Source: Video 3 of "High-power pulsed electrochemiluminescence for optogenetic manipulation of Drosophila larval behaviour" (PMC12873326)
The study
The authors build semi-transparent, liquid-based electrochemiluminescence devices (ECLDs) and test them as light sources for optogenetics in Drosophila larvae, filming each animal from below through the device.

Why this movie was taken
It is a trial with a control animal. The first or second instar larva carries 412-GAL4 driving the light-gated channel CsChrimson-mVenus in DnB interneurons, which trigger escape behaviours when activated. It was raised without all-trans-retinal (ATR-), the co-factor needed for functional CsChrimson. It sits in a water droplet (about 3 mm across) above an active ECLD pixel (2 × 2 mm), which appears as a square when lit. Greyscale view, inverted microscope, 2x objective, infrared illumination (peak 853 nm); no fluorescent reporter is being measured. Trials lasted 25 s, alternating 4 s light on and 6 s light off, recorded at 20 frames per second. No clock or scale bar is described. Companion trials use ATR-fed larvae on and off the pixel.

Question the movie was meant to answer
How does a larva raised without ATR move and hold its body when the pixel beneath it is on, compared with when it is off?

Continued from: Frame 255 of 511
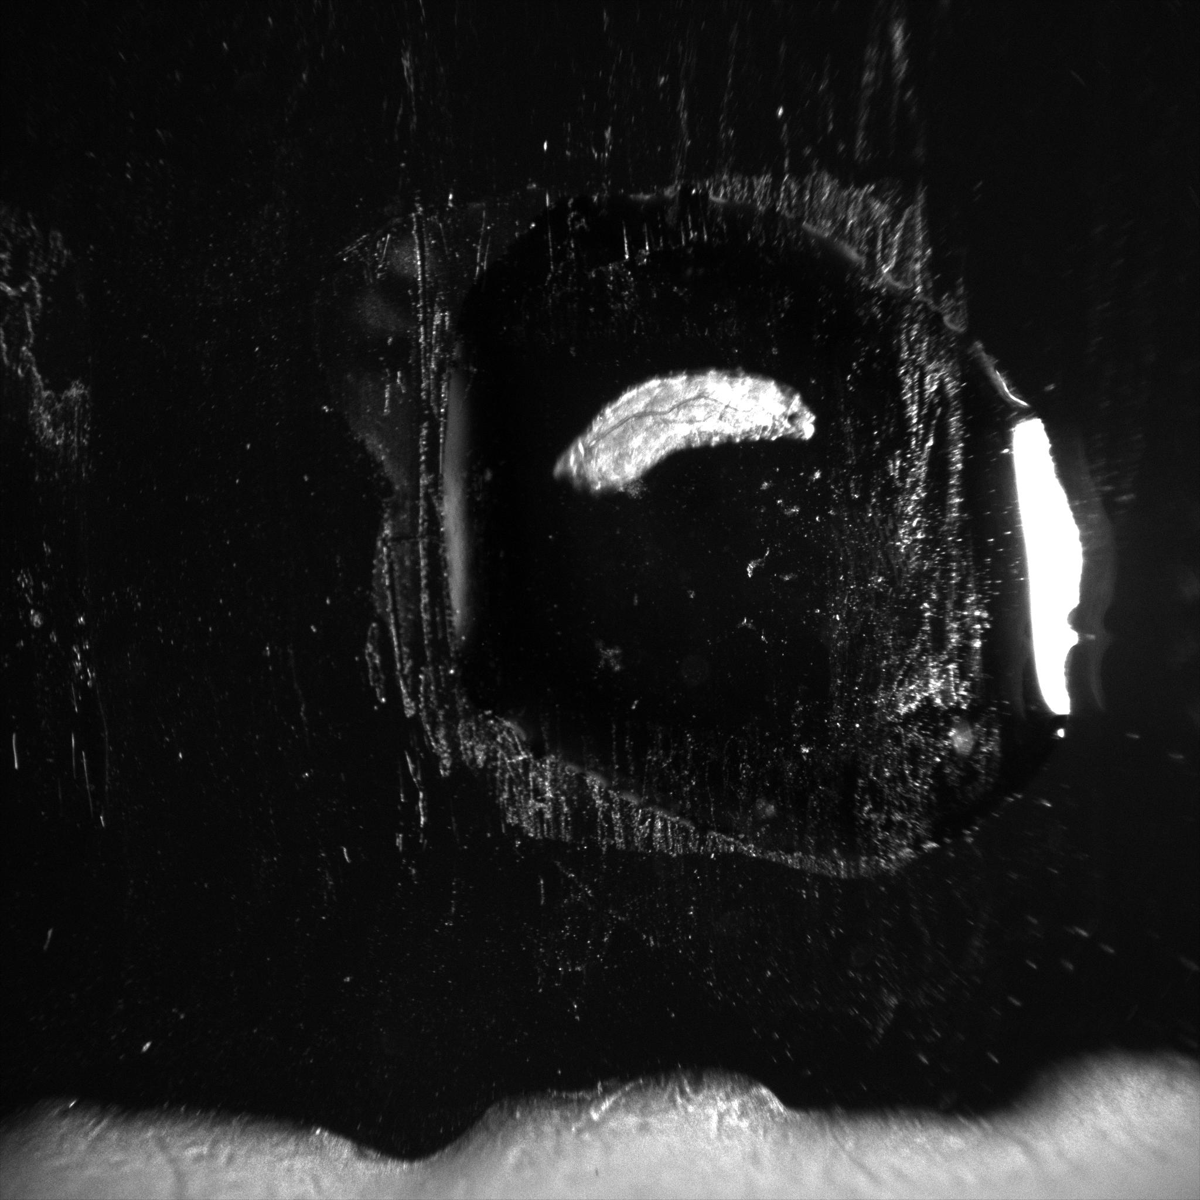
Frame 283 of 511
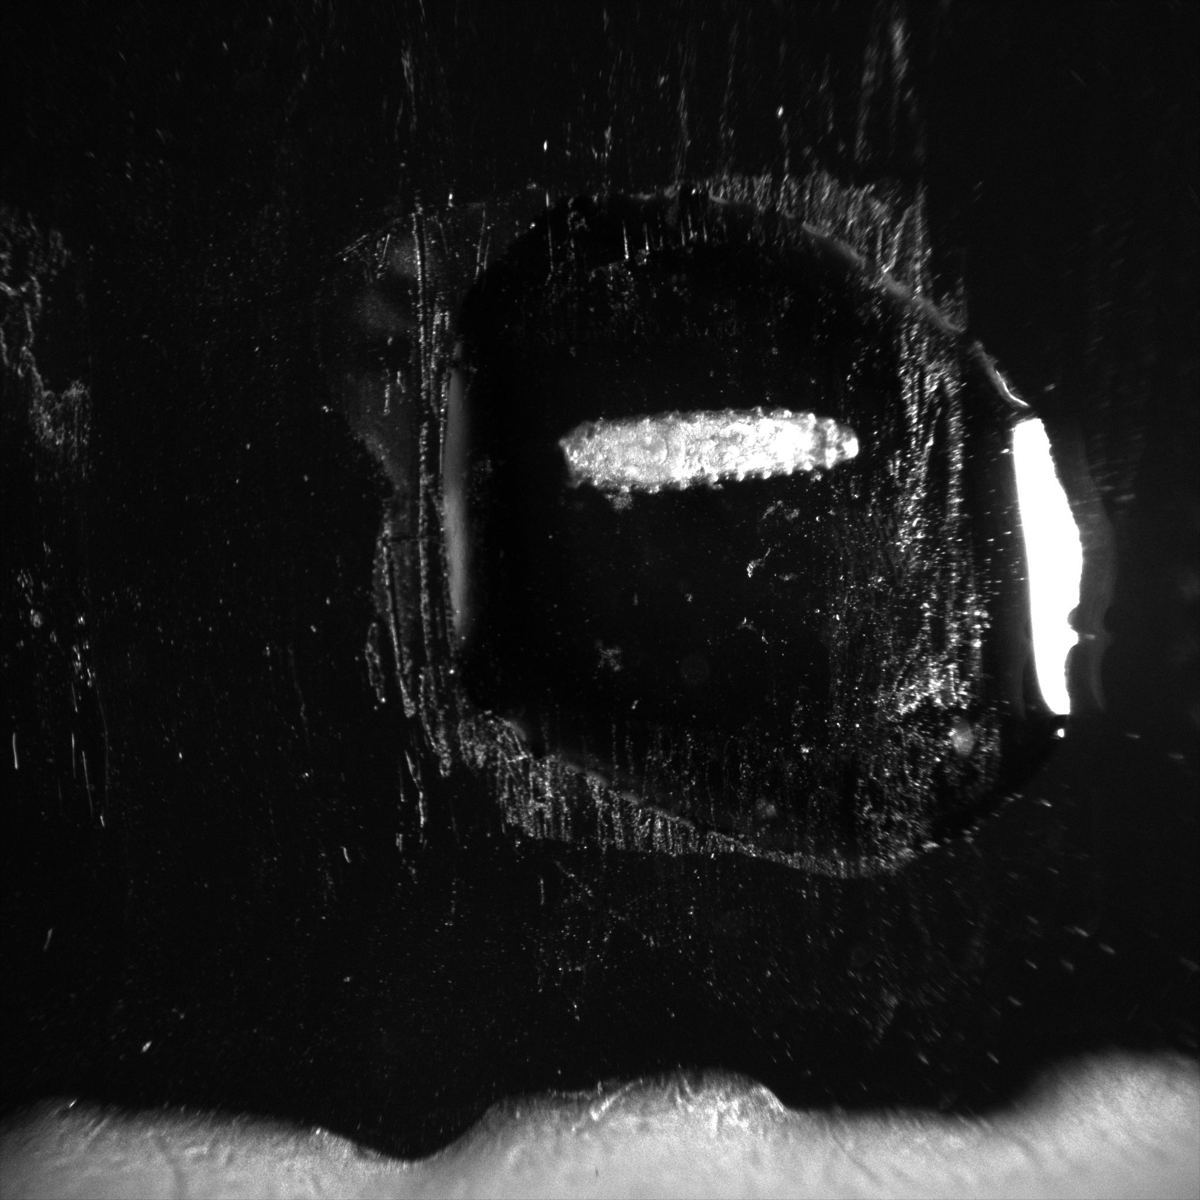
The larva uncurls and extends again in darkness, repeating much of its last bending cycle and so supporting an internally generated pattern of movement. Over about 0.25 s the rear swings outward and straightens while the likely head hooks further toward the concave side. By about 0.45 s the body is short and blunt-tailed, with its rear turned slightly away from the old concave side. The head stays hooked for another half second and unbends mainly between 13.5 and 13.8 s. Bending muscle activity therefore probably fades first in posterior segments, then in anterior ones. This time no strong bend to the opposite side follows.

Over the last 0.7 s the body lengthens by about 13%, probably as longitudinal muscles relax and fluid pressure extends the segments. The rear half stays nearly in place while the front third extends and tapers, so this is stretching rather than crawling.

As the bend releases, the probable tracheal trunk slides back to the convex flank and disappears there, and rows of bumps, probably segmental folds, emerge along both flanks. The body has therefore rocked back from its partial twist without a complete roll. At about 14.1 s the larva is straight and extended, a posture similar to that before the first pulse.

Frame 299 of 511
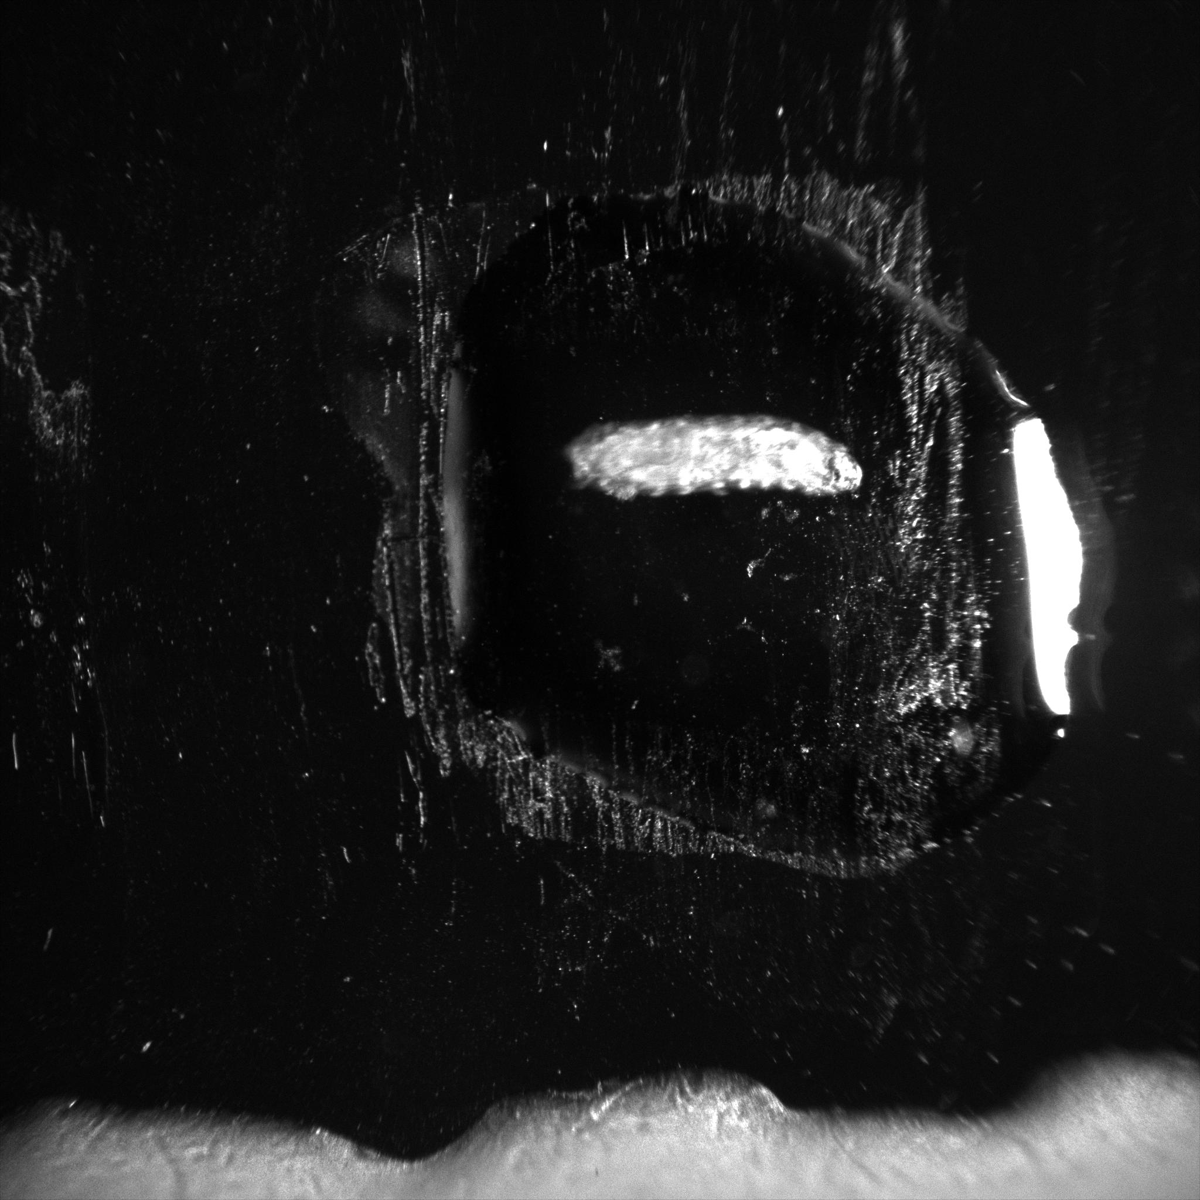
The larva starts another bend in darkness, this time led by its head end, so the straight posture at the end of the last cycle was only a brief stage. For about 0.25 s the body lengthens slightly while the tapered head begins to turn toward one flank. The head then draws in and blunts, the front of the trunk arches, and the end-to-end distance falls by roughly 8% before partly recovering. Longitudinal muscles in the anterior segments of that flank probably contract first, while the rear stays comparatively straight.

Dark marks reappear at the turning tip, consistent with mouth hooks and with this end being the head. The marginal bumps soften intermittently, suggesting tilt or slight axial rocking, but no roll can be followed.

The pixel is still dark at about 14.9 s, just before the next scheduled pulse. This shallow bend therefore precedes the light, and its continuation after onset should not by itself be credited to DnB activation.

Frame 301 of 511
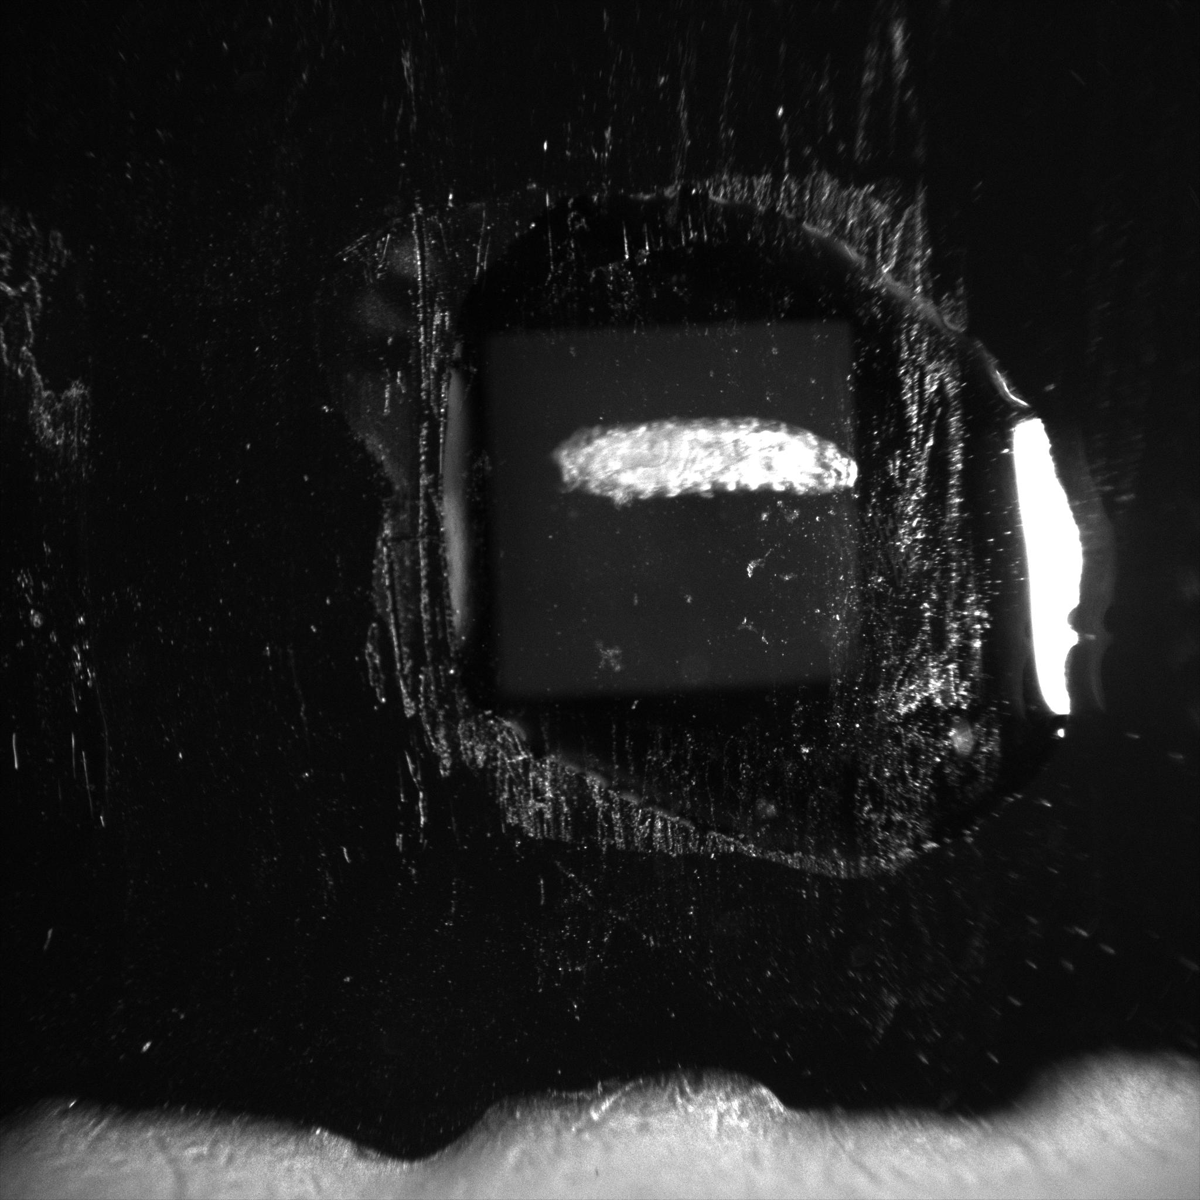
The larva meets its second light pulse, at about 15.0 s, while already partway through a shallow head-led bend, and shows no abrupt curl or roll at onset. The likely tail pushes outward by about 70 µm in total over the two frame steps, the first of which ends before the pixel lights. The head tip draws back by only about 25 µm, mostly in the second step. The body therefore lengthens by about 3% as its rear extends, probably because longitudinal muscles there relax and fluid pressure stretches the segments. Having begun in darkness, this extension is best read as ongoing spontaneous movement.

As at the first onset, a single lit frame is too short to test for a DnB-driven response. Nearly the whole body lies over the pixel, with the head tip at its edge, so most of the ventral nerve cord should be lit. The useful test is whether the existing bend deepens or simply relaxes during the next few hundred milliseconds.

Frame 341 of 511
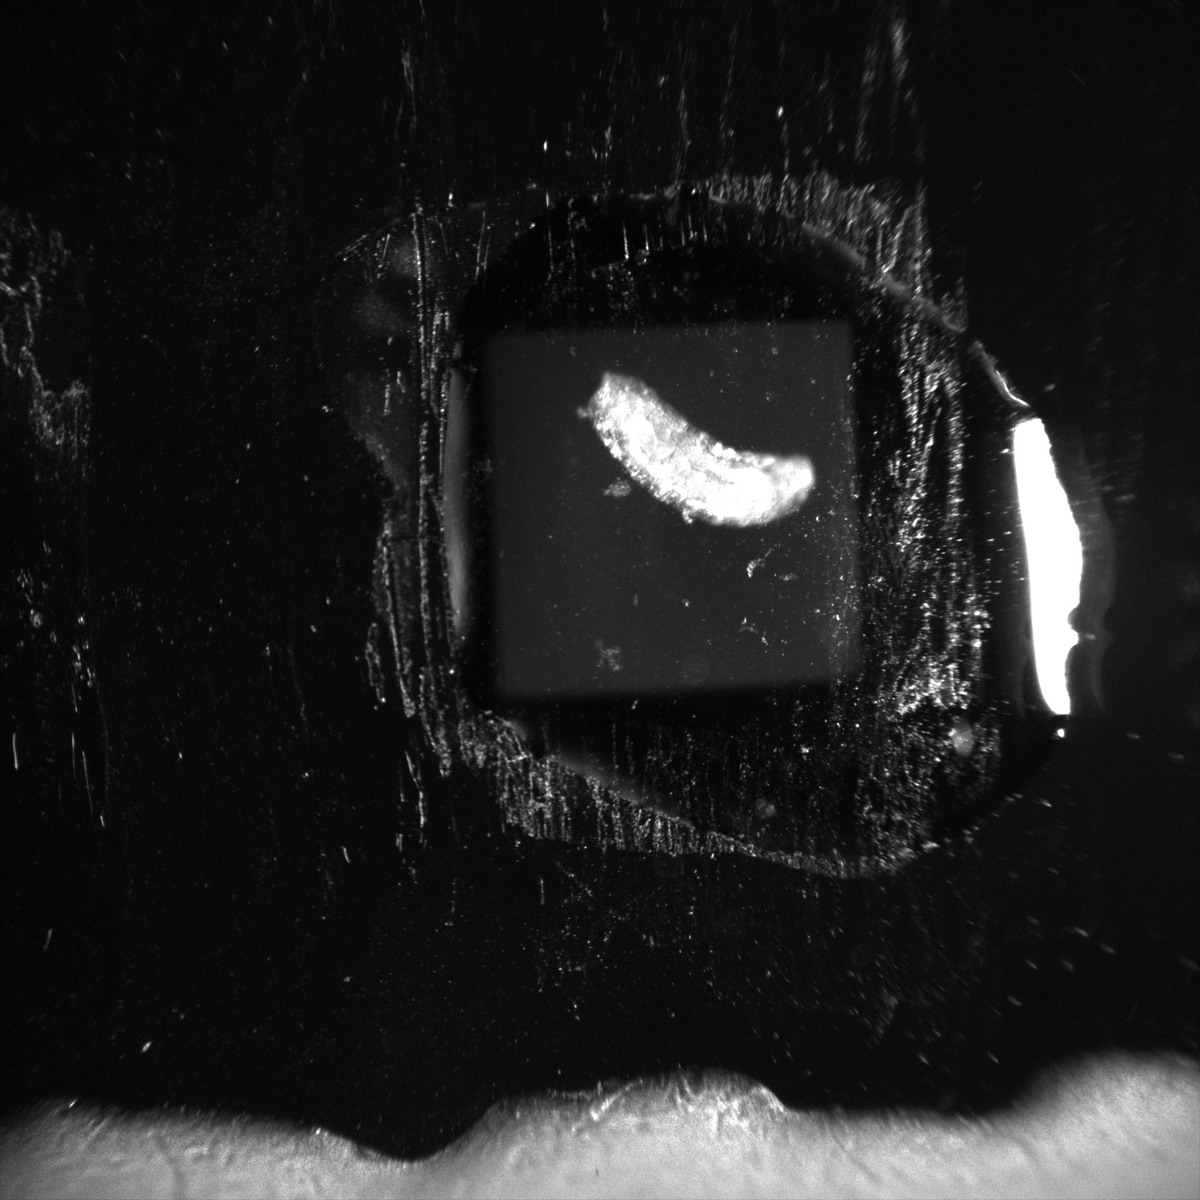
The larva goes through another bending cycle under the light, but its sequence repeats the one already seen in darkness. The shallow bend present at onset does not deepen at first: 0.35 s into the pulse the trunk is still nearly straight. A broad C then forms by about 15.7 s, close to 3 s after the previous C, much like the interval before that. The probable tracheal trunk appears again but stays near the convex flank, so the body twists less than in the dark Cs. As before, the rear straightens while the head hooks further, leaving a short, blunt body by about 16.7 s. Posterior longitudinal muscles probably relax before anterior ones.

The body then bends the opposite way, as it did after the C in the preceding dark period. The tail swings about 0.4 mm sideways, nearly all within 0.15 to 0.2 s, before any stretching. The same face of the larva, with a curved gut outline in its rear, is in view before and after, so longitudinal muscles of the other flank have probably contracted; axial rotation has not simply reversed the view.

The C is not held, and no complete roll can be followed. This favours spontaneous bending over DnB-driven escape, though a weak light effect remains possible, since the C starts about 0.4 s after onset and bending is stronger than in the first pulse.

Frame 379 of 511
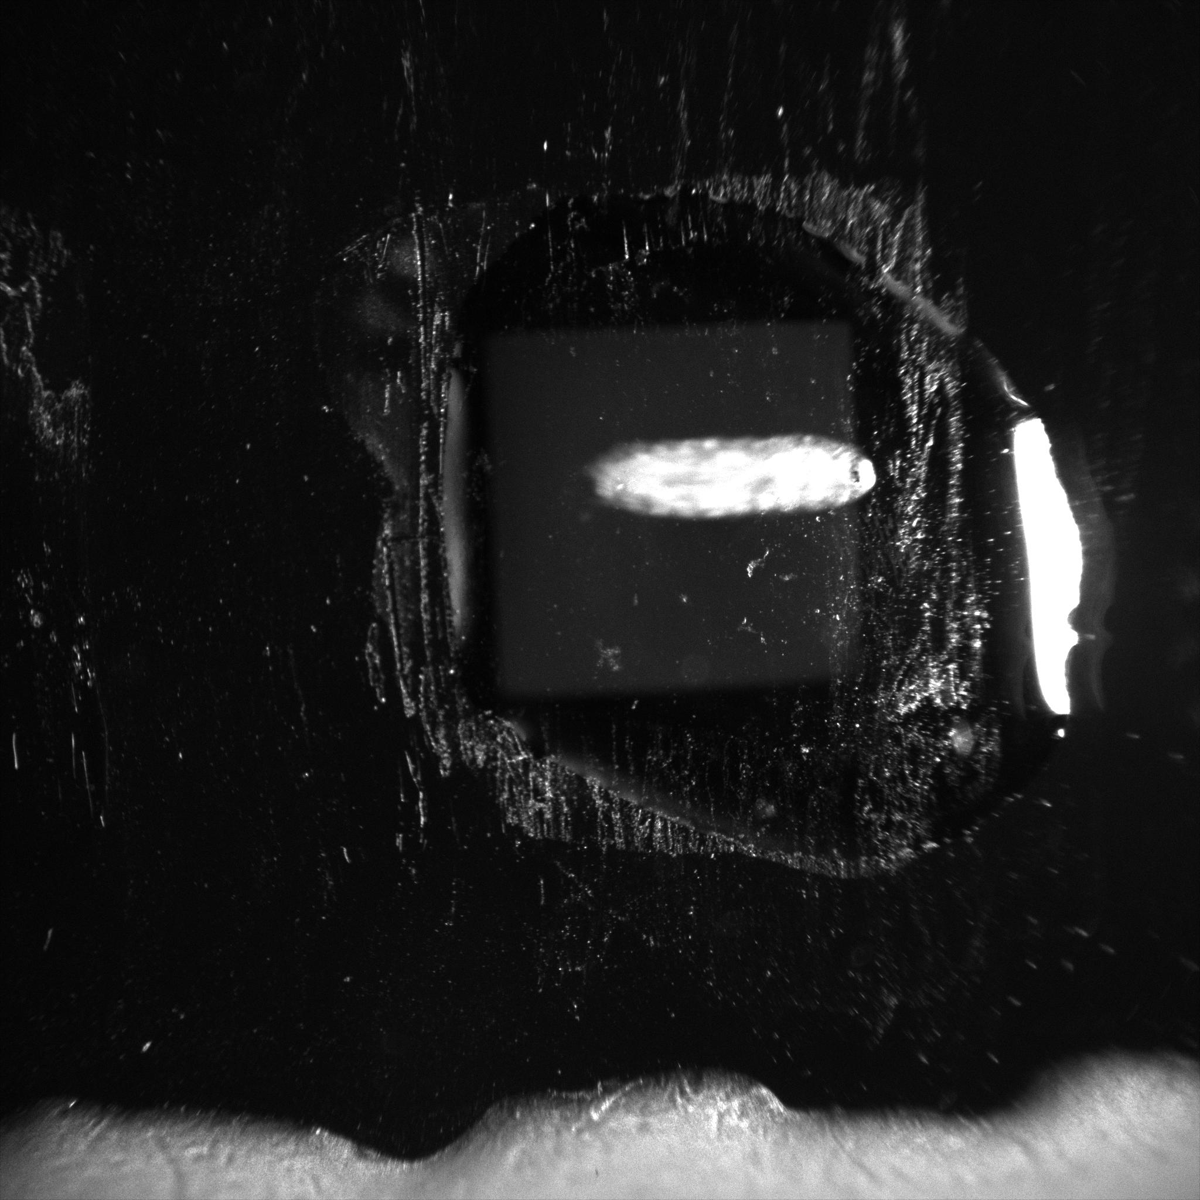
The larva releases its opposite-side bend and stays straight for over a second with the pixel still lit, the reverse of a sustained DnB-driven C-bend. The likely head extends first, tapering within 0.3 s, and the rest of the trunk then swings into line by about 17.65 s, probably as the contracted flank's longitudinal muscles relax.

The straight body then shortens, lengthens and shortens again, between about 1.65 and 1.53 mm. In the first stroke the tail and most of the trunk slide toward the head together by about 0.2 mm, while the head tip advances only 0.1 mm. The body then slips back and the second stroke repeats the slide. The shortening is therefore concentrated in the front segments, whose longitudinal muscles probably contract and then relax, with little ground gained in water. No wave passes from segment to segment: the bumps along both flanks move almost in step, unlike the travelling contractions of crawling. The body also blurs as it shortens, so it probably lifts or tilts from the focal plane, which could account for part of the change.

No new C appears about 3 s after the one at 15.7 s, so the bending rhythm proposed earlier is not strict. With the pulse nearly over, the control still shows no sustained bend or complete roll.

